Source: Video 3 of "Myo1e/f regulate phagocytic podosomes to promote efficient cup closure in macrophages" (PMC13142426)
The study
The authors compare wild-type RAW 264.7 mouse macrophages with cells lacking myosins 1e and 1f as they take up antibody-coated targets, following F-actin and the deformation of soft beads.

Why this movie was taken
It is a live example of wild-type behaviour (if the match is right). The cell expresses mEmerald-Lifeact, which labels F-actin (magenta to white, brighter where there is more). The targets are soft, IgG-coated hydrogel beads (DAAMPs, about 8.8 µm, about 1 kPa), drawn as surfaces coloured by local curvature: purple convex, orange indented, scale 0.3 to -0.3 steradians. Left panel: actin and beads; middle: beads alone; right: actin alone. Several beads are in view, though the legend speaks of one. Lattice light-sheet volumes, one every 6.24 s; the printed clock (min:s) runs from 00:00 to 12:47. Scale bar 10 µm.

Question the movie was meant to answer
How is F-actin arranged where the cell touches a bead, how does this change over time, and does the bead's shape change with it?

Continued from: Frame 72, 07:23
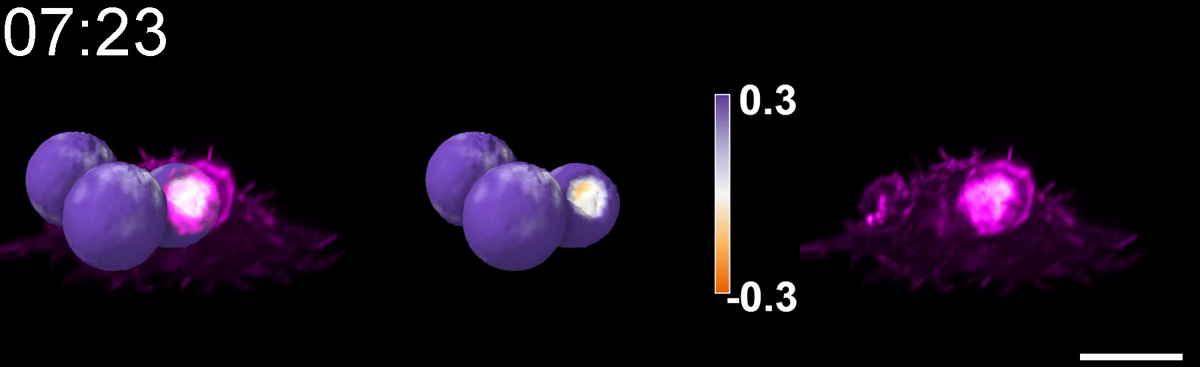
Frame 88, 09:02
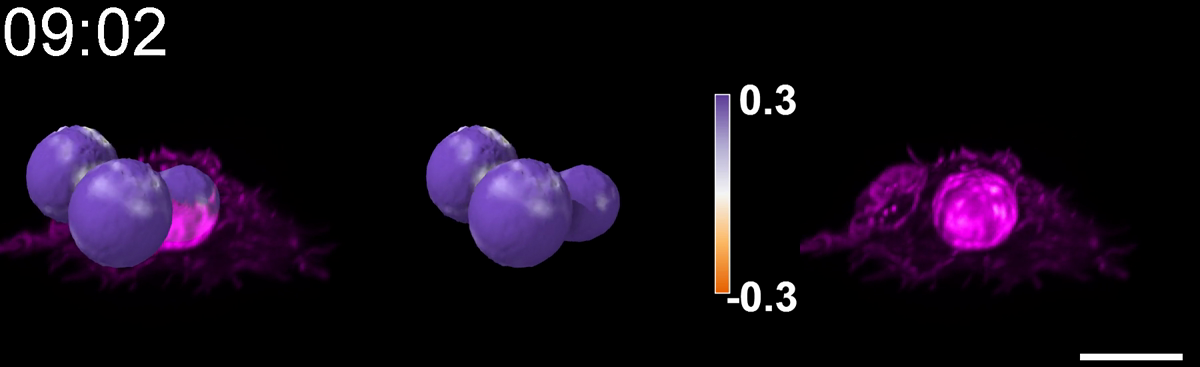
Having closed over the bead, the macrophage strips away the F-actin plug, then builds an actin coat around the cargo. The plug first condenses at 07:29, when the dent beneath it is deepest; by 07:41 Lifeact falls to a faint shell with one bright punctum and the dent is gone, so the gel rounds up as the actin pressing on it is removed. The shell stays dim through 08:12, then brightens within about 40 s to a peak near 08:50, and by 09:02 has sharpened into patches and curved bars around an 8 µm sphere. Repeated Arp2/3-dependent actin 'flashes' are known on phagosomes holding Cryptococcus, but were extremely rare on IgG-coated latex beads in the same study (PMC2920849). A flash strengthens the case for engulfment, though an unsealed cup could do likewise.

The bead stays convex but narrows from about 8.2 to 7.5 µm as the coat assembles, while the outside beads keep their size. The coat may be compressing it, though movement in depth or dimmer bead signal could also do this.

Above it, a fan-like ruffle rises and shrinks among dorsal spikes. The second cup regrows into a broad oval wall around a dark centre with small foci. The front outside bead drifts nearly 1 µm toward the phagosome. An intense focus behind it flares from 07:54, peaks at 08:31 and fades by 08:44, perhaps a brief attempt to grip that bead. The rear bead's flickering pit lies away from visible actin and is probably noise.

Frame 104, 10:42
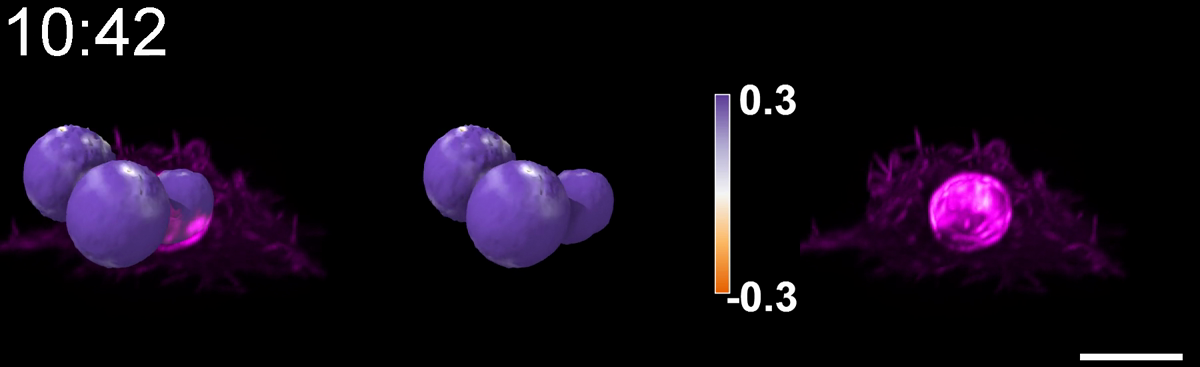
The macrophage strips the F-actin coat from its swallowed bead and then builds another, so the coat that peaked near 08:50 was not a single event. Lifeact around the cargo thins into fine curved bars by 09:21 and falls to a faint barred outline, still somewhat above its surroundings, by 09:46-09:52. Actin returns from about 10:00 as separate patches on the upper and basal walls, then spreads into a bright, barred shell by 10:42. This probably reflects renewed Arp2/3 assembly alternating with disassembly, as in the flashes known on other phagosomes. The bead stays convex and about 7.3-7.5 µm across, neither swelling when the first coat is stripped nor shrinking under the second. Its earlier narrowing was therefore not a simple reversible squeeze. Recurrent coats fit internalised cargo better than a working cup, but sealing remains unproven.

Dorsal spikes look brightest while the coat is weakest and fade as it returns, perhaps through competition for actin, although per-frame contrast scaling could exaggerate this.

The second cup loses its oval wall, crumpling into ruffles by 09:52 and leaving only scattered spikes by 10:42. The front outside bead moves on toward the phagosome until about 09:27, then drifts back about 0.7 µm by 10:05. Both outside beads remain without lasting dents, suggesting a stalled attempt.

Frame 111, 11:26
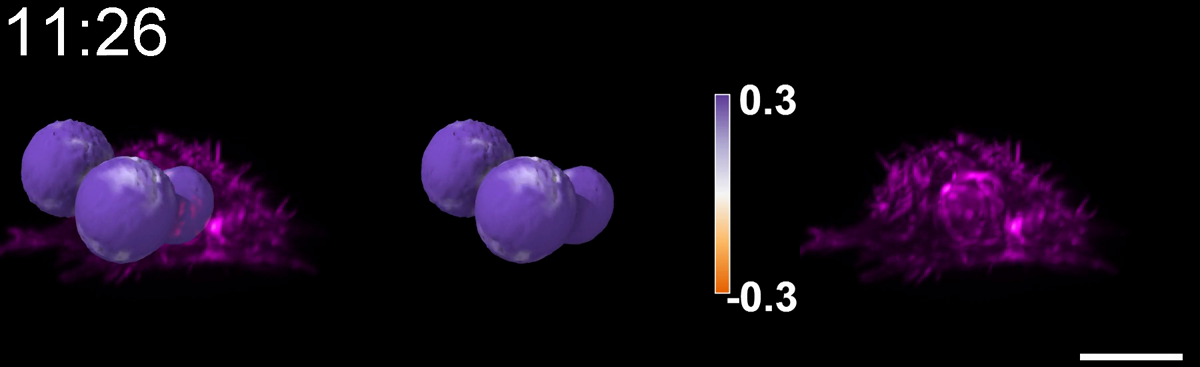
The macrophage ends its second actin flash on the swallowed bead, completing another build-and-strip cycle. Lifeact forms an almost complete shell around the cargo through 11:01. The lower face then opens by 11:13, leaving a ring with a bright cap at 11:20 and faint curved bars by 11:26. Disassembly has probably overtaken Arp2/3-driven assembly region by region rather than everywhere at once. Coat peaks near 08:50 and 10:55 lie about two minutes apart, though two peaks cannot establish a rhythm. The shell's narrower outline probably reflects lost side actin, since the bead keeps its width. A pale patch on the bead's upper face from 11:01 to 11:20 may be slight flattening under the coat, but it barely exceeds the usual flicker.

A separate focus appears beside the phagosome at 11:01, becomes a looped patch by 11:13, then a bright basal streak. It may be a ruffle or macropinocytic cup, or actin moving off the phagosome. The cortex brightens as the coat fades, again fitting actin competition or contrast scaling.

The front outside bead again shifts about 0.7 µm toward the phagosome, as it did around the first coat, without a lasting dent; cell shape change or pulling is possible but unproven. The rear bead's pit deepens from 11:07 to 11:20 and is gone by 11:26, away from resolved actin, so it is probably noise.

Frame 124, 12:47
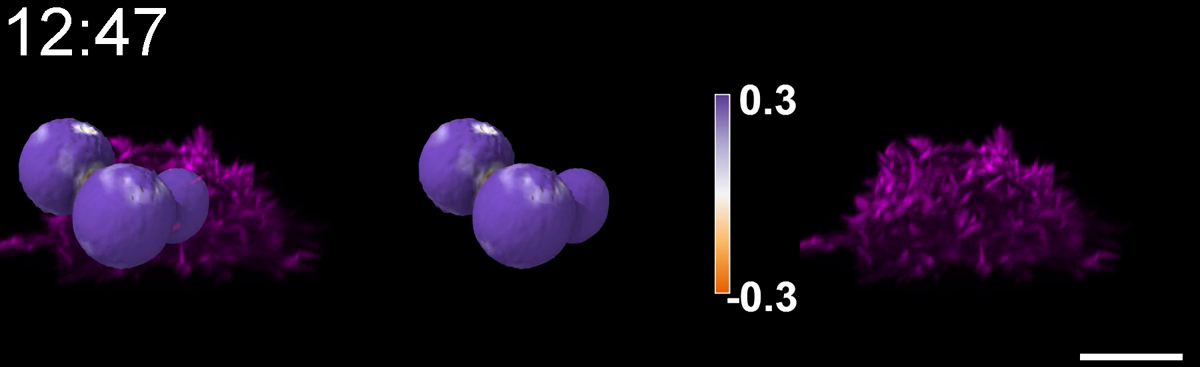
The macrophage finishes stripping its second actin coat and leaves the swallowed bead nearly bare to the end. The ring, cap and basal streak visible at 11:26 are gone by 11:38, and only scattered short bars cross the phagosome afterward, where Lifeact drops to or below the level of the surrounding cell. Another coat at the same spacing would peak near 13:00, and the earlier two began brightening 30-60 s before their peaks. A rise should therefore show between about 12:00 and 12:30, yet none appears by 12:47, so the cycle has at least slipped and may have stopped. The cargo stays convex and about 7.5 µm across, and does not regain width without its coat.

F-actin now lies mostly in cortical spikes and small ruffles, with a tuft brightening on the dorsal surface. Beside the rear bead, from 12:03, a thin sheet rises as a rounded fold and becomes nested arcs by 12:47. This is probably renewed Arp2/3-driven protrusion at the stalled second contact, though a ruffle unrelated to the bead is possible.

A concave strip between the two outside beads persists from 11:38, but it lies at their junction, so surfaces merging or bead contact explain it better than cell force.

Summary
Macrophages take up IgG-coated targets through Fcγ receptors, whose signalling is known to drive Arp2/3-dependent actin assembly. This cell's first attempt at the lone bead stalled: the bead rose from the start, actin foci filled the cup (01:33-02:17) and apparently shoved it sideways near 02:04, then largely disassembled by about 03:00 as the bead sank back. Actin returned from 03:13, and the rebuilt cup widened to about 10 µm and climbed until about 04:40. From 05:12 it constricted into a bright belt that pinched the bead into two lobes by 06:14-06:51. The outer lobe collapsed inward at 07:10, and actin filled the opening by 07:23. Contraction, inward-growing teeth or both could supply the force. The actin plug was lost by 07:41. Actin coats then surrounded the bead, peaking near 08:50 and 10:55, and each was stripped away without a resolved dent; no third coat had begun by 12:47. The bead ended apparently internalised, though membrane sealing was never shown. A second cup beside the paired beads repeatedly formed and regressed, leaving both beads outside.

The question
The movie answers this clearly for arrangement and timing, but only partly for cause. F-actin forms an uneven ring with discrete foci and radial bars (00:00, 01:33), then a taller, smoother cup with ridges on its wall (04:47). It next becomes a constricting belt (05:36-06:51) and finally a plug (07:23). Bead shape changes with it: mild flattening beside the early ring, a waist from 05:36, strong concavity beside the belt from 06:14, and a weakly concave patch under the plug. The bead rounds up once the plug disperses. The neck at 04:47 is probably a surface-merging error. Lifeact cannot identify the motors, and one cell cannot show what myosins 1e and 1f do. The legend that probably belongs to this movie names a wild-type cell but calls uptake unsuccessful, which fits the first attempt and the outside beads, not the lone bead's end.

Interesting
1. Uptake ended in a jump. After slowing constriction, the outer lobe passed through the ring between 07:04 and 07:10. This resembles the 'popping' of soft beads into the cup described in RAW cells, attributed to elastic recoil and much rarer with stiffer beads (PMC8585483). Confidence is moderate to high for the jump, lower for its trigger, because belt slippage could contribute. Faster imaging with acute myosin II or Arp2/3 inhibition would test it.

2. Actin coats returned about two minutes apart. Such flashes were extremely rare on IgG-coated latex beads in RAW cells but common on Cryptococcus phagosomes (PMC2920849), so the large size, softness or squeezing of this cargo may matter. They could delay phagosome maturation or reflect cyclic signalling. Confidence is high that coats recurred but low that they are rhythmic, with only two peaks, no third rise when expected, and an unproven seal. Longer imaging with a membrane marker, PI(4,5)P2 sensor and outside-accessible bead stain would help.

3. The swallowed bead looks smaller: nearly 10 µm across before squeezing, about 8.2 µm after the jump, and 7.5 µm once the first coat assembled, with no recovery when coats were stripped. The outside beads keep their size, and the engulfed bead in another wild-type movie of the study also shrinks, from about 10 to 8 µm. Lasting compression or acid-induced gel shrinkage is possible. Confidence is high that the drawn surface shrinks but low that the gel does, because depth or signal loss could mimic it. Three-dimensional volumes, a pH sensor, bafilomycin and beads in acidic buffer would separate these.

